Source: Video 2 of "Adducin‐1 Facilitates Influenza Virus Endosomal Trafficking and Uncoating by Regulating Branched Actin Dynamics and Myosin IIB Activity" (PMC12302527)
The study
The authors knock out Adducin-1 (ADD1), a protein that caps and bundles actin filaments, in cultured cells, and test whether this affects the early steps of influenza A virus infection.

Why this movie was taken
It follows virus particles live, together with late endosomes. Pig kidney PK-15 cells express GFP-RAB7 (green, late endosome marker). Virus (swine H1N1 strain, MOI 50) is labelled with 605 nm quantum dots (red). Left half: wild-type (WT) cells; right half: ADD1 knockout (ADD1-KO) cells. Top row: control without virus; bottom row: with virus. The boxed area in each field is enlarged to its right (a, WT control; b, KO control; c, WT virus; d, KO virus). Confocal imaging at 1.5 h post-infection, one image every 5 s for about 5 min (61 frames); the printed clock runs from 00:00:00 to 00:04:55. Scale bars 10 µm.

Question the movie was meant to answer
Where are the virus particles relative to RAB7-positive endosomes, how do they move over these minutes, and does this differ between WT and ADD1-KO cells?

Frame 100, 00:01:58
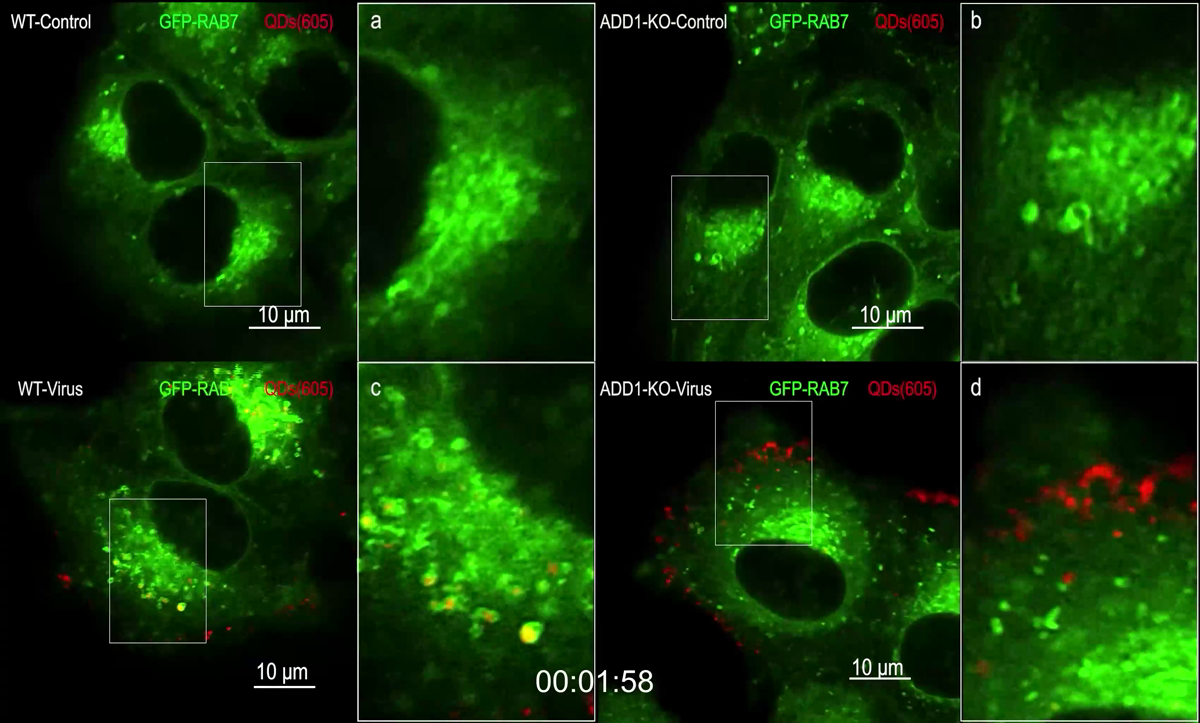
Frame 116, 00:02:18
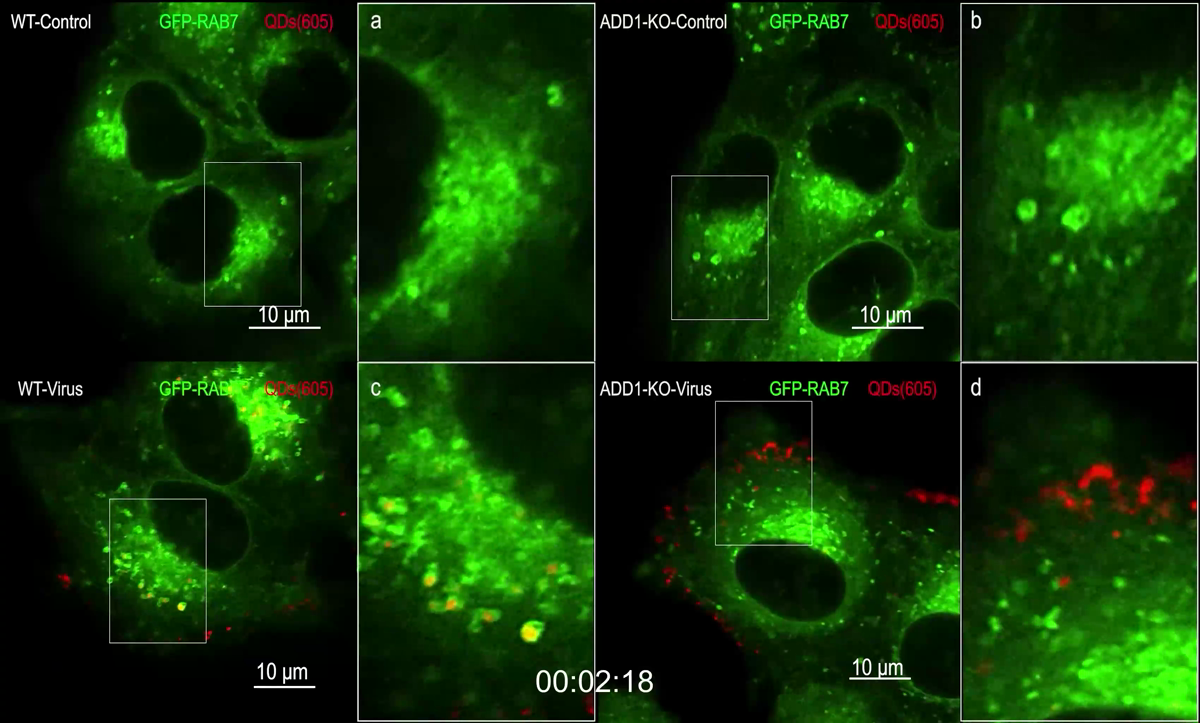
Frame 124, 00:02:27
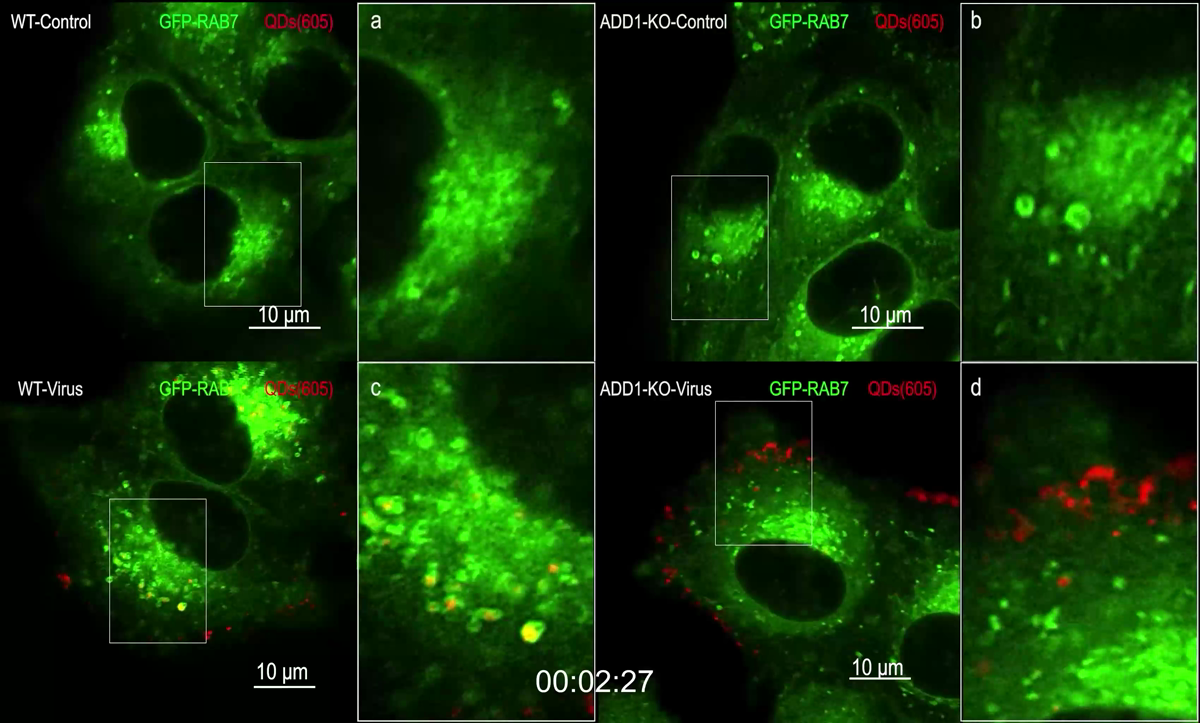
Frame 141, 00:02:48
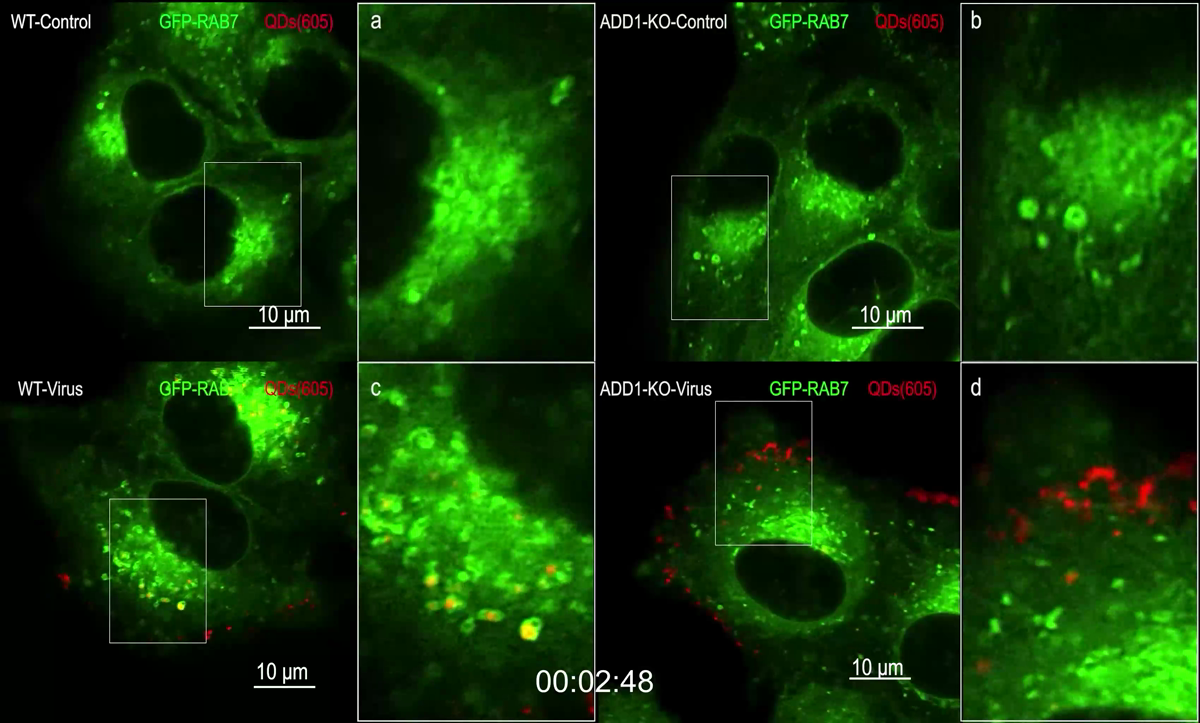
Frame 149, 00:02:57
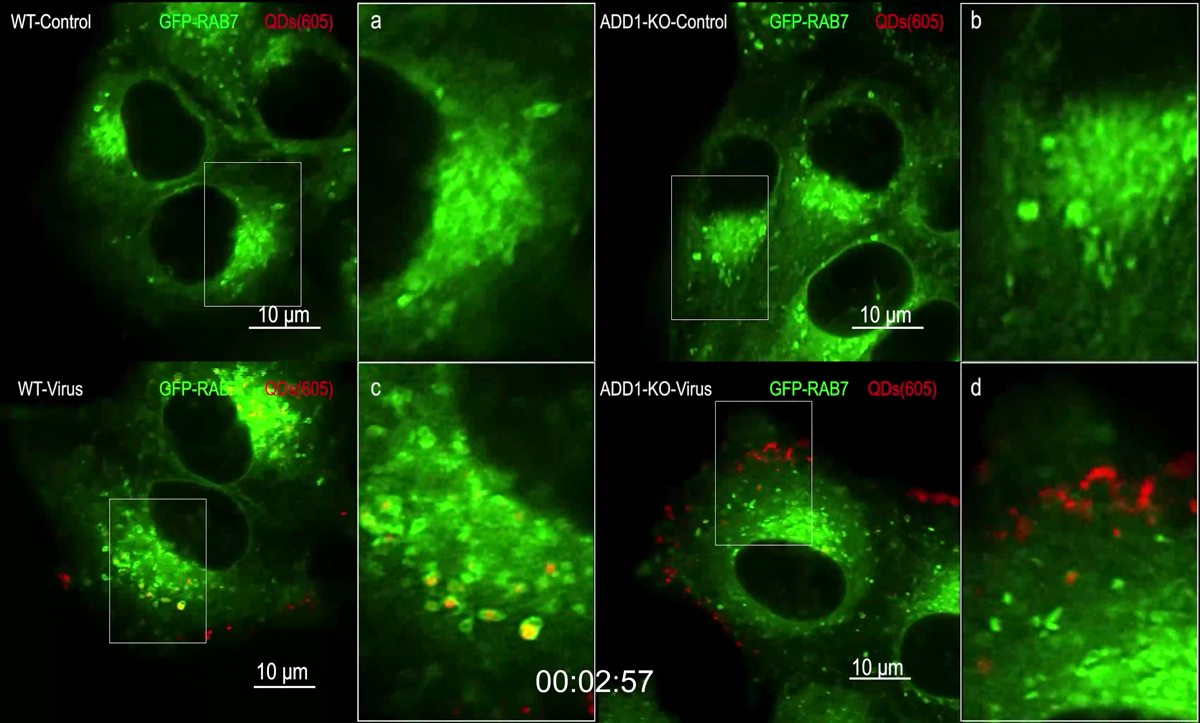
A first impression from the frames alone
Scattered virus clumps become a more continuous scalloped line with an arch. Seen: at the start the marginal virus is a set of irregular clumps. From about 01:40 an arch roughly 2 µm across (by eye) is clear, and from about 03:56 to 04:45 neighbouring clumps look joined into a wavy line that follows the same band. Inference: particles held on one continuous membrane could be tracing its outline, such as a ruffle, a bleb base or an uptake cup that never closes. Established knowledge: influenza can enter by macropinocytosis, and cup closure depends on actin remodelling, so loss of an actin-capping protein could plausibly leave open cups. Aggregates, filamentous virus or slow focus drift could give a similar picture.

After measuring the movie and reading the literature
Clumped virus slowly joins into a wavy line
In one infected ADD1-knockout cell, an arch of clumped, labelled flu virus that was already there at the start moved inward and became joined to one neighbouring clump, but nothing in the images shows that it lines a stalled uptake cup.

The finding concerns red, quantum-dot-labelled influenza virus along the upper margin of one infected ADD1-knockout cell. The reader saw scattered clumps turn into an arch and then a scalloped line, and suggested virus tracing a membrane fold or an uptake cup that never closes.

First, what cannot be tested: there is no membrane dye, actin label, fluid marker, surface quench or depth series for this cell. The cause is therefore open.

What is seen is one arch and one joining link. The arch does not form during the movie; it is in frame 1, about 2 µm wide. A dim U-shaped bridge to the clump on its right then brightens from about 36 to about 70 grey levels between 01:45 and 03:05. The left link does not change. Of 17 clump pairs in the band, two gain, and both contain that same link; none of nine gains in the wild-type inset. A cruder test over whole panels found similar gains in wild type, so I claim no genotype difference.

The arch crown moves inward 0.7 µm, more than the clumps beside it, while an inner spot and the nucleus hardly move. The cell flank directly above the arch moves inward by a similar amount. Other stretches of the edge do not follow consistently, and one goes the other way. Red over arch and bridge is steady. The simplest reading is that a marginal clump is bent by local edge movement until it meets its neighbour. Slight tilt or deconvolution effects remain possible, because the bridge gains far more than the crown loses once the crown is tracked.

Labelling may explain the clumps: biotinylated virus was labelled on the cells with streptavidin dots, which can crosslink. That is inference. Large clumps contain less green than their surroundings (ratio 0.62), but some clusters contain more, and image merging could cause it.

The cup idea is weak. Green inside the arch matches the adjacent cell lobe, not medium, and the paper reports equal internalisation. Influenza can use a macropinocytosis-like route, so it is possible but unsupported.

The joining was not seen in five other movies. The paper reports marginal accumulation and places it on branched actin, but in the parts read does not describe this shape. I score it low: a real, small rearrangement in one cell, cause unknown.

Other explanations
1. Virus held on branched actin just under the membrane, the authors' view (about 20%; compatible with edge deformation). FOR: more NP overlap with F-actin and ARPC5 in KO, and CK-636 partly restores perinuclear virus; slow virus in actin-rich areas in Video 7. AGAINST: no actin label in this field; low green under the clumps fits it less well.

2. Tilt, focus or deconvolution change brings the U base into view (about 12%). FOR: single plane, processed frames, legs and U base gain 76% while the crown hardly changes. AGAINST: punctum size steady, rise sustained, clumps measurably move.

3. Virus tracing an open ruffle or uptake cup that never closes (about 6%). FOR: 2 µm size and curved outline; influenza can use a macropinocytosis-like route. AGAINST: green in the arch interior is 31, like the adjacent lobe (34) and far from medium (1.0), so no medium-filled lumen is visible in this plane, though blur could hide one. Cytoplasm extends beyond the band. The paper reports about 95% internalisation in both genotypes, scored against DIC boundaries. No cup marker was used.

4. Filamentous virus (about 2%): not resolvable.

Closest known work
Nearest: PMC12302527 (opened), the source. Same: virus held at the margin after ADD1 loss. Left as new: only the shape and joining of one marginal clump chain, in one cell.

PMC3068995 (opened, passages): influenza can enter by a macropinocytosis-like route needing actin dynamics. Same: the proposed pathway. Differs: HeLa cells and inhibitors, no ADD1; ruffling was not unambiguously identified and live imaging was called for.

Abstract only: PMC4161027 (epsin loss stalls U-shaped clathrin pits; nanoscale pits, not a 2 µm arch); PMC6757057 (ADD1 phosphorylation and lamellipodia; no virus); PMC7240151 (QD labelling of viral lipids through biotin-streptavidin; related chemistry).

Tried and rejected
Phase correlation of green gave exactly 0, probably locked by static labels; template matching replaced it. A first all-pairs test on whole panels found link gains of 15 or more in 7 of 83 (KO), 8 of 63 (WT), 3 of 423 (Video 1 KO) and 1 of 29 (Video 1 WT) pairs, with WT up to +30. It included bright green and label areas and non-independent pairs; the narrower test gave 2 of 17 and 0 of 9. The two disagree on whether WT shows such gains, so no genotype difference is claimed. The fixed-box crown loss of 20% was withdrawn after tracking. Unnormalised edge motion was replaced by normalised. Low green as proof of extracellular virus was rejected.

